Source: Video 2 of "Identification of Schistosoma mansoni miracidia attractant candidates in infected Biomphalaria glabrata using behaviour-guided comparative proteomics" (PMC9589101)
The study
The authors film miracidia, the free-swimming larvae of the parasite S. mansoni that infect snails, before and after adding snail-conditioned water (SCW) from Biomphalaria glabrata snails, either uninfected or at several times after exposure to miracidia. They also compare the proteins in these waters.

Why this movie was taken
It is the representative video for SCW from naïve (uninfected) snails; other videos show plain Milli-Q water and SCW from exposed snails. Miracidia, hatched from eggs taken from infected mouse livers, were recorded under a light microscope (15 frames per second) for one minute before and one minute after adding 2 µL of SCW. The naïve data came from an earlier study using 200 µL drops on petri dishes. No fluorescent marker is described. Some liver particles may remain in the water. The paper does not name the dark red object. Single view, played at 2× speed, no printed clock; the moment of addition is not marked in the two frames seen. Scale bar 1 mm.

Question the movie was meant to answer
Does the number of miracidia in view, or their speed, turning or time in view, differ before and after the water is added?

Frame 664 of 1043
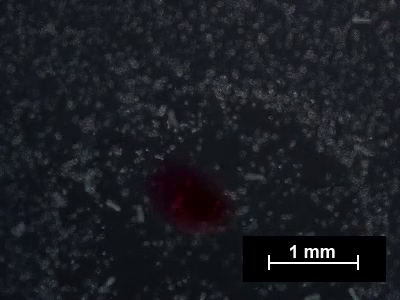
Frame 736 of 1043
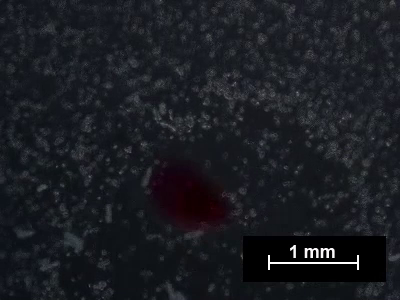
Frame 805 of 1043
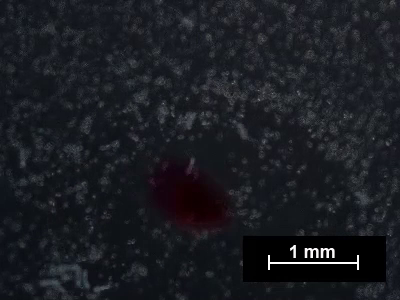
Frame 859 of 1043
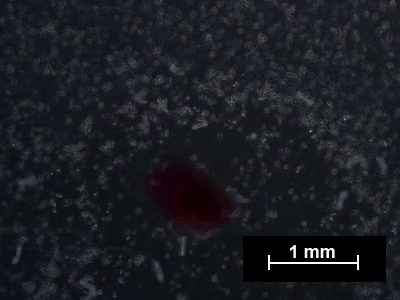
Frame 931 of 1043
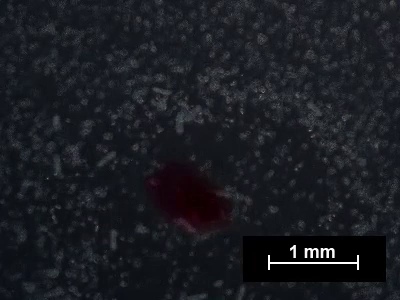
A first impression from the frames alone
Near-complete retention of chance visitors could build the crowd without any increase in arrivals. Baseline traffic was at least nine crossings in about 15 s (frames 265-397), with about one larva in view on average, so each stayed roughly 1.5-2 s. After delivery, about ten larvae are present by frame 664, roughly 15 s later. At an unchanged arrival rate, holding nearly every visitor would give about that number. The plateau of six to twelve that follows would then imply a stay of roughly 10-20 s, so larvae still leave and are replaced. The reversals at frames 899-911 and 1021-1033 show a mechanism. This is an estimate from one movie and a roughly counted baseline, and long-range attraction is not excluded.

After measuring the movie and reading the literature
Crowd grows with more arrivals, not retention alone
After water from uninfected snails is dropped in, parasite larvae cross into the camera view about eight times more often and each stays only about twice as long, so the crowd is not simply chance visitors being held; whether the extra entries are new larvae or the same ones coming back cannot be told from this view.

Schistosome miracidia crowd into view after water from uninfected snails is added. The first reader proposed that this could come from holding nearly every chance visitor, with no more arrivals and stays of 10-20 s. First, a limit: these movies cannot separate first arrivals from returns, because larvae are unmarked and lost outside the frame.

The crowd is real: about one larva in view before, about ten by 15 s, then a plateau of 10-12. But entries into view do not stay constant. Inward crossings go from 20 in 57.5 s to 158 in 58.4 s. A link-free estimate agrees, 40 to about 315-345 per minute on the plateau, and the linker recovers 76-90% of synthetic crossings. Mean stay rises from 1.3 to 2.7 s, ratio 2.2 (1.5-3.3), though only 1.2 at one inset. Both refuting conditions are met.

The start is less clear. In the first 7 s entries are not clearly raised (4, p=0.34), and the link-free estimate stays at baseline for 10 s. Retention may start the crowd, yet at least three larvae pass straight through. At 7-15 s, linked entries are five times baseline.

Three-week snail water, also attractive, gives the same two rises (9 to 39 entries; stay 0.96 to 2.2 s). Milli-Q leaves entries unchanged (17 to 16); 16-hour water shows a non-significant rise (8 to 18). Stay also drifts up in both, but with intervals that include no change.

Larvae turn back more: 1 of 20 outward crossings of an inner line return before, 70 of 188 after, above the roughly 10% false returns in simulation. Entries rise at the drop-facing edges (11 to 152) but not at the top (9 to 6); in Video 6 the contrast is weaker (3 to 27 against 6 to 12, p=0.06). This suggests recirculation in a patch larger than the view. Against that, quick re-entries near an exit number 86 where 69 are expected, a small excess. Patch-scale retention and longer-range attraction both remain open.

The source paper already measures both factors over nine replicates: tracks per minute +154%, duration +104%, and its Figure 1B shows the packed tracks. Earlier assays report the same measures, and a 2025 study describes turning on leaving a cue as what keeps larvae in. The finding as stated is contradicted here and answered in the paper; what remains is a caution that tracks per minute may include returns.

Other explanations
1. The first reader's claim, pure retention of chance visitors at the camera scale. FOR: in the first 7 s entries are not clearly raised (4, p=0.34), the link-free estimate stays at baseline for 10 s, and few larvae leave. It may therefore start the crowd. AGAINST: entries are 5x baseline at 7-15 s and about 9x on the plateau; the stay is about 2.5 s. 3% as the account of the crowd.

2. Retention at the scale of the whole patch, with constant first-time arrivals and larvae recirculating across the frame edge. FOR: turn-backs 1/20 to 70/188; top-edge entries 9 to 6. AGAINST: only a small excess of quick nearby re-entries (86 versus 69); Video 6 far sides go 6 to 12 (p=0.24, so no clear rise but no shown absence) and its near/far contrast is p=0.06. Not excluded; about 30%.

3. Longer-range attraction raising true arrivals. FOR: entries rise within about 7-10 s. AGAINST: no rise at the top edge in the main movie (9 to 6, small counts). Not excluded; about 20% as a major contributor.

4. Mechanical effect of adding a drop. AGAINST: Milli-Q also clears particles, with entries unchanged, 17 to 16. FOR a small part: stay and speed shift a little there too (1.2 to 1.8 s, interval of the ratio includes 1; median speed 1.93 to 1.71 mm/s). Below 3% for the crowd.

5. Tracking artefact. AGAINST: stricter detector, link-free estimate, synthetic walkers and overlays agree. It can shift rates by 10-25%, not eightfold.

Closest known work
- PMC9589101 (source; opened in passages): nearest. Same movie; tracks per min and stay both rise. Left over: no edge-by-edge flux or re-entry test.
- PMC12704881 (opened in passages): larvae accumulate at a cue border by turning more on leaving, the "boundary reaction" that keeps them in after finding the patch by chance. This is the known form of the retention idea and of the turn-backs counted here. Differs: one-hour large-arena gradients.
- PMC6744689 (opened in passages): number entering the view and duration both rise with susceptible-snail water; cites about a 4-fold increase for naive SCW. Differs: other snail waters.
- PMC6358113 (opened in passages): tracks from entrance to exit, duration in view and group aggregation rate. Same quantities; no separation of re-entry in the passages read.
Left as new: only a caution about what tracks per minute counts.

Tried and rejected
- First linker with a 48-px step limit broke fast baseline tracks (129 pre tracks); replaced by one with a 62-px limit and body-axis cost.
- Raw track counts (68 to 385 per min) rejected as rates: about 40% of post tracks start in mid-field through fragmentation.
- Repeated frames: none among kept frames.
- Drop mechanics rejected for the crowd by Milli-Q.
- The stronger statement that most plateau entries are re-entries was dropped after the pairing test gave only a small excess.

